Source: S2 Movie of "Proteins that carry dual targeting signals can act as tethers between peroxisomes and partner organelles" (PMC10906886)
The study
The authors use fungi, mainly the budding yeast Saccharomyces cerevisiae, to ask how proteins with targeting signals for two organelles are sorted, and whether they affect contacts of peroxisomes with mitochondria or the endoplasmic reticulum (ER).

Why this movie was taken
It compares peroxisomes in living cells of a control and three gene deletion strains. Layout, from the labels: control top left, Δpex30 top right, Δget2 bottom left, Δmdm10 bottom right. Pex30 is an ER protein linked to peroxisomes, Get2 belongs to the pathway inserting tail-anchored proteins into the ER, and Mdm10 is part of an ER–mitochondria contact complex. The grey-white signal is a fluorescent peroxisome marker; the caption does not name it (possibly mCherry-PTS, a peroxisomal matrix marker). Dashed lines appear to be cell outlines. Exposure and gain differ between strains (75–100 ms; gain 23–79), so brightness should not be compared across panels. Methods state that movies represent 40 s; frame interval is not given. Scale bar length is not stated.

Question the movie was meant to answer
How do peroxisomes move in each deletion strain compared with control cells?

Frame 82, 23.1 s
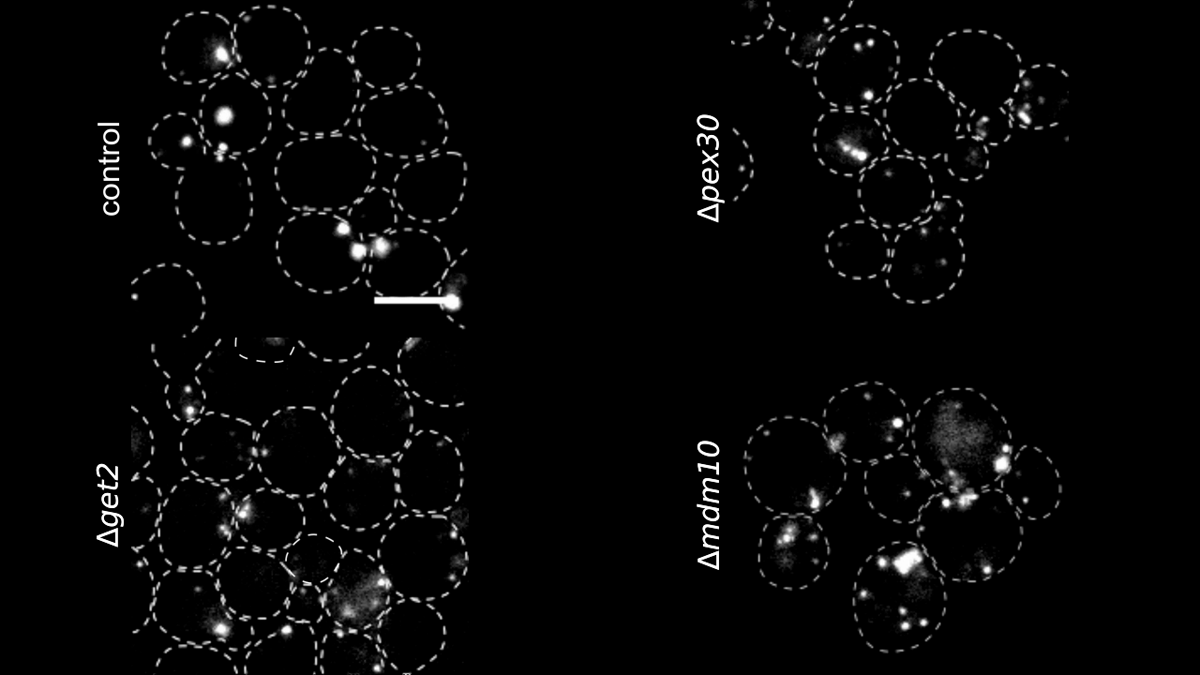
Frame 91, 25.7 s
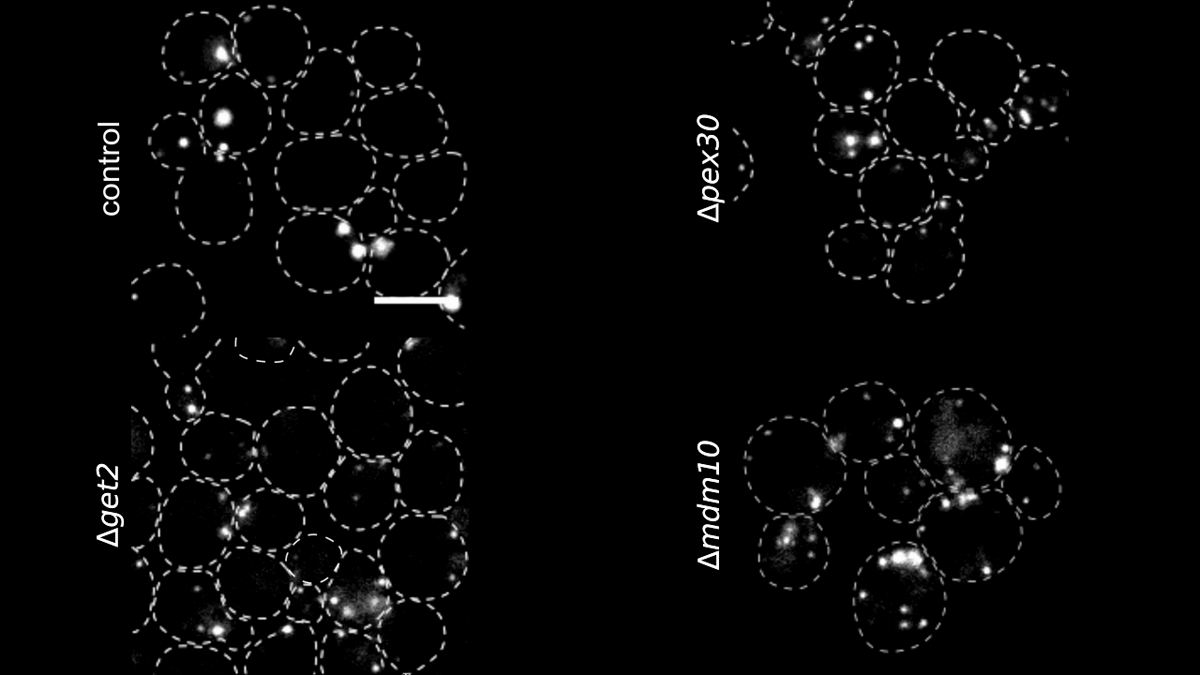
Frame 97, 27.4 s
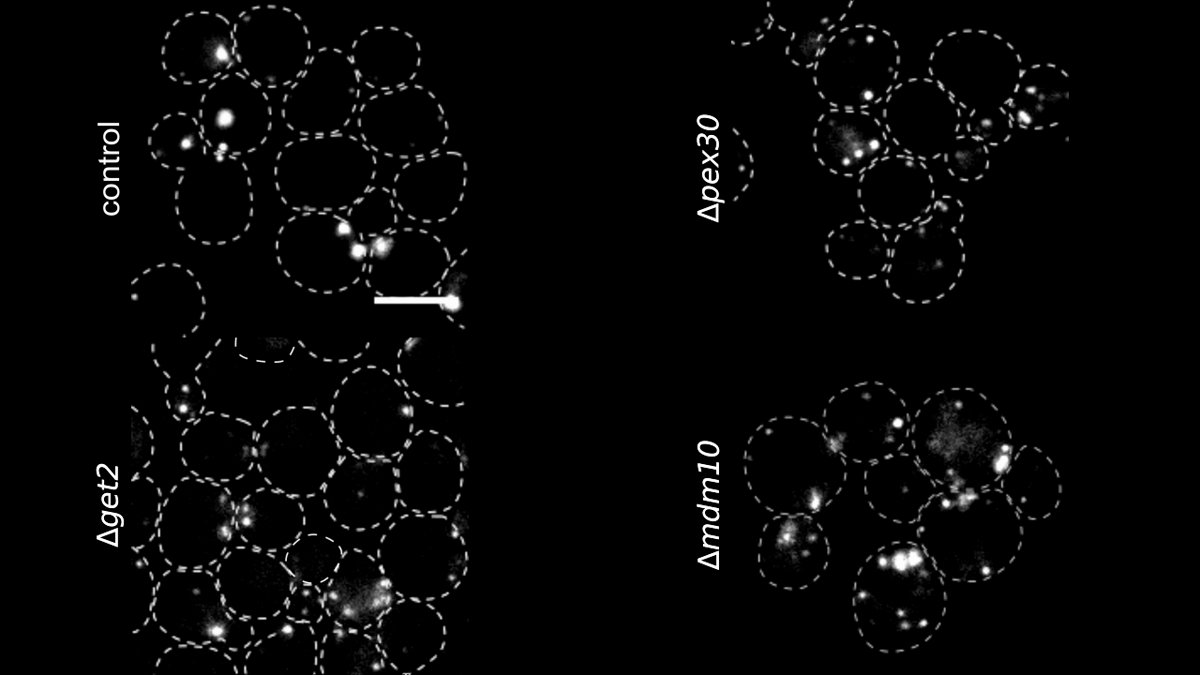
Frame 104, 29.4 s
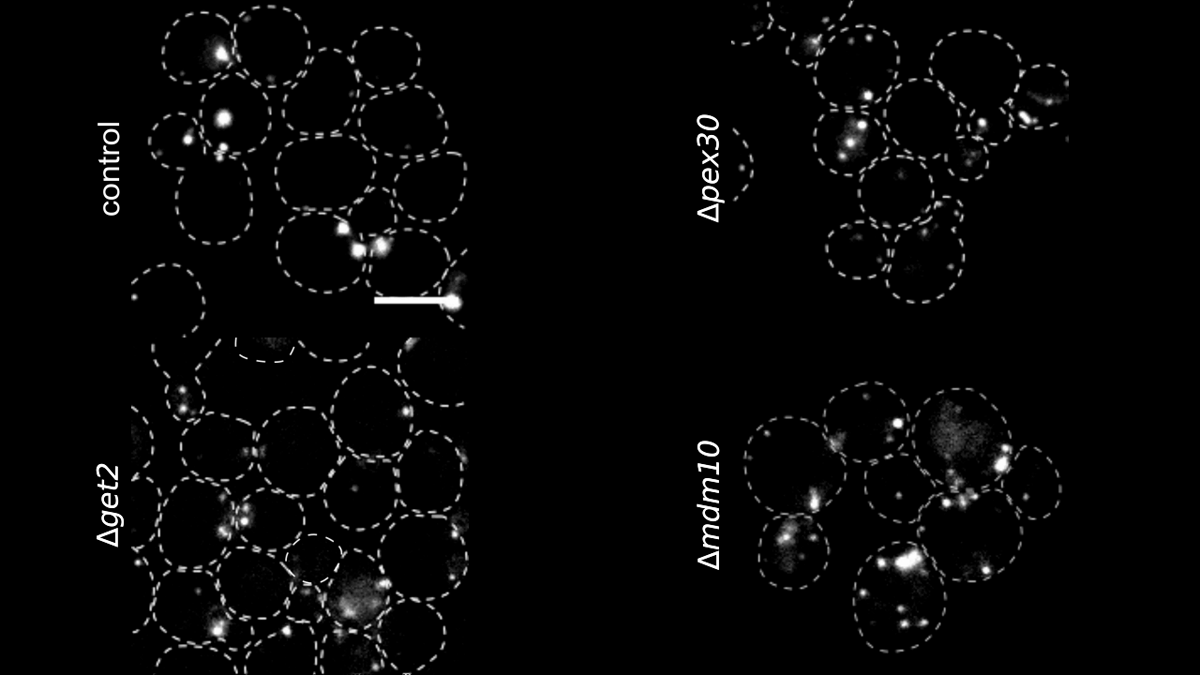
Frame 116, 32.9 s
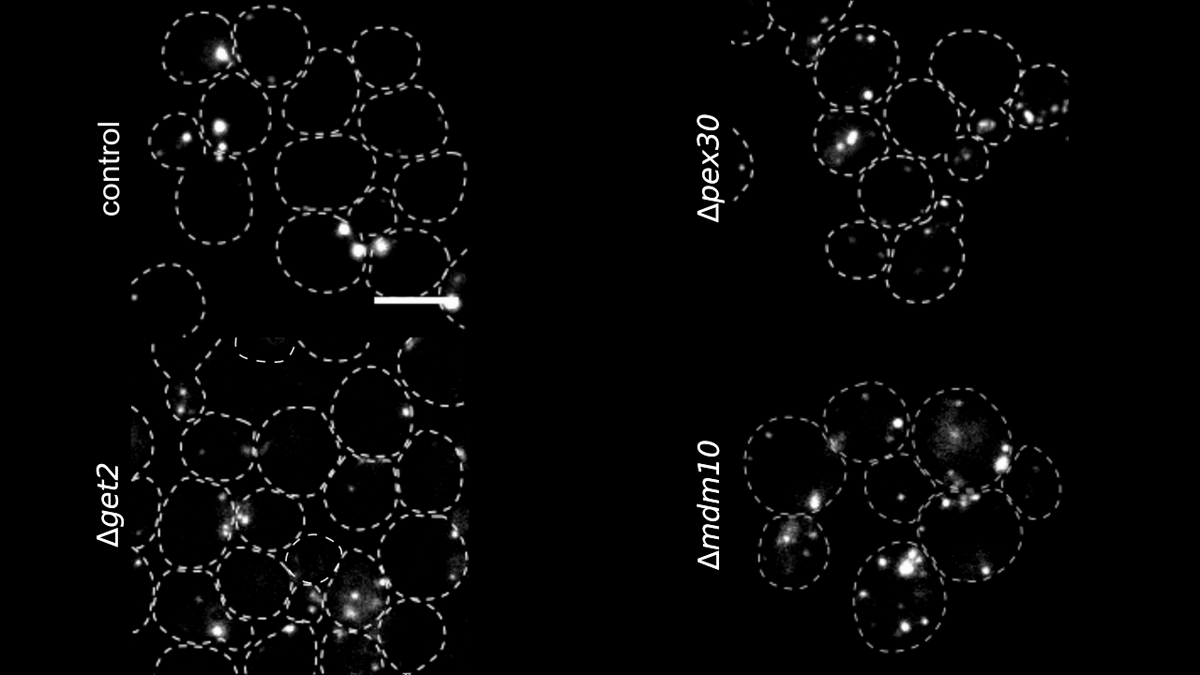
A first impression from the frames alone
Peroxisomes line up in regular rows that keep their order while the row turns. Seen: the peroxisomes form a short chain at 23.1 s, a straight row of three at 24.0 s, a diagonal row near the edge at 27.4 s, a steeper line at 29.4 s and a near-vertical column at 30.9 s, before closing up. Random crowding should rarely give repeated straight, similarly spaced rows. Inference: the organelles may be beads on one ER tubule, mitochondrion or cytoskeletal track, or may be incompletely divided and joined by thin membrane. Pex30 acts at ER-peroxisome contacts (established), so a changed attachment along ER is plausible. Only one cell shows this clearly.

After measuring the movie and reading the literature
Peroxisomes briefly line up but swap places
In one yeast cell lacking Pex30, three peroxisomes form short straight rows at least twice, but the row breaks in between and a different peroxisome most likely ends up in the middle, so they do not behave like one fixed turning chain.

No marker for ER, mitochondria or peroxisomal membrane accompanies this movie, so the proposed track or membrane link cannot be tested. What can be tested is behaviour. A fixed chain should keep the same organelle in the middle and should not stretch freely.

In 1 of 1 hazy Δpex30 cell the rows are real. After removing duplicates (95 distinct images of 141, about 0.42 s apart), three tracked peroxisomes lie nearly straight and evenly spaced for eight consecutive images at frames 74-85. They line up again at 97-109, when the line turns from 31° to 80°.

The row does not last between these times: at frames 86-95 the spots are bent (height/span up to 0.47). When the second row forms, the former end spot is most likely in the middle. A global search over all linkings favours this (889 against 1141 px² for keeping the same middle member). It is favoured, not proved, since two spots come close in a 2D view. A second exchange near frame 110 is uncertain because spots merge. Given these identities, gaps change three- to sixfold. A persistent membrane link or a chain turning as a unit is therefore poorly supported.

Whether crowding alone suffices is less clear. Straightness by itself is not unusual (P 0.08-0.29). Straight and even images are rare for three independent spots (P 0.001-0.015) but less so for four or five (up to 0.12), and more than three are visible. Against pure crowding, M and R move together in row 1 (r = 0.57, about 0.045 after correcting for three pairs), and the cell has 21 of 95 regular images against 0-5 in seven other cells. These cells differ in spot number, mobility and crowding. A support shared for about three seconds stays possible at about 30%.

Generality is not shown: 0 of 2 other scored Δpex30 cells, 0 of 4 Δmdm10 and 0 of 1 Δget2 repeat it (longest run 2), nor do 0 of 4 S1 Movie cells (longest run 3). One of the two Δpex30 cells rarely has three spots.

The paper reports more, smaller, highly mobile peroxisomes in Δpex30, not rows. Fig 9A has an unremarked arc of four; S16 has no Δpex30. Earlier work reports raised number and cytosolic marker and a review cites raised mobility. Stable chains are known in fission mutants.

Seen: transient rows, a break, a likely exchange. Inferred: mostly crowding of mobile peroxisomes. Low interest unless it repeats with markers.

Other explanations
1. A short-lived shared support (ER tubule, mitochondrion or actin cable), mainly in row 1: about 30%. For: 8 even images, M-R co-movement, the excess over other cells. Against: no marker; the row bends at 86-95; L-M and L-R steps are not clearly linked in row 1 (0.21, -0.04).
2. Incompletely divided peroxisomes joined by membrane through the whole window: about 6%. Against: the likely change of middle member, and gaps stretching to 30 and 37 px. Light between close neighbours is expected from blur and saturation; at wider gaps the minimum falls to about 40-55 of 255 in several row 2 frames. A thin membrane without matrix marker would be invisible, so a brief link in row 1 is not excluded.
3. Rotation of the whole cell or nucleus carrying fixed spots: about 3%. Against: relative distances change.
4. Display or splicing artefact: about 1%. Duplicates inflate apparent persistence but do not create rows.

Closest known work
Nearest: PMC10906886 (source, opened in passages), same strain and movie. Same: more, smaller, mobile peroxisomes in Δpex30. Left as new: brief, breaking rows with a likely exchange of middle member, in one cell.
PMC8374871 (opened in passages): pex30Δ has increased peroxisome number and a cytosolic mCherry-PTS1 pool, which may account for the haze; no rows in the passages read.
PMC8640217 (review, opened in passages): cites increased mobility without Pex30, conflicting reports on number, and less mobile clustered pre-peroxisomal vesicles without Pex30 and Pex31; no rows in the passages read.
PMC10112978 (opened in passages): in a fission-deficient mutant, vesicles form a single structure with Pex27 puncta between matrix puncta; a physical chain, whereas here the order likely changes.
PMC4467191 (search abstract only): fission-deficient peroxisomes segmented like beads on a string.
PMC4957030 and PMC5119935: not in the open collection.

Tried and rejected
First crops were on the wrong cells because the preview is cropped and scaled; corrected in checks.
Other-cell scores in checks were affected by drawn outlines, the scale bar or, for 'get2 mid' (15 regular images), a circle spanning several cells. In particular a check's 'pex5 left' run of 21 and 'ctrl big' 73% straight are not used. A check repeats the scoring with drawn marks painted out; its overlay still shows some detections on haze (Δmdm10 hazy) and on the edges of painted or bright patches, so it is a rough comparison. Δpex30 low has three spots in only 2-18 images and S1 'pex5 left' in 1-41 of 103, so they hardly test the pattern.
Circular shifting of the tracks gave P 0.003 (count) and 0.03 (run), which speaks against pure crowding, but the window was chosen after seeing it.
Bridge-signal profiles are not decisive.

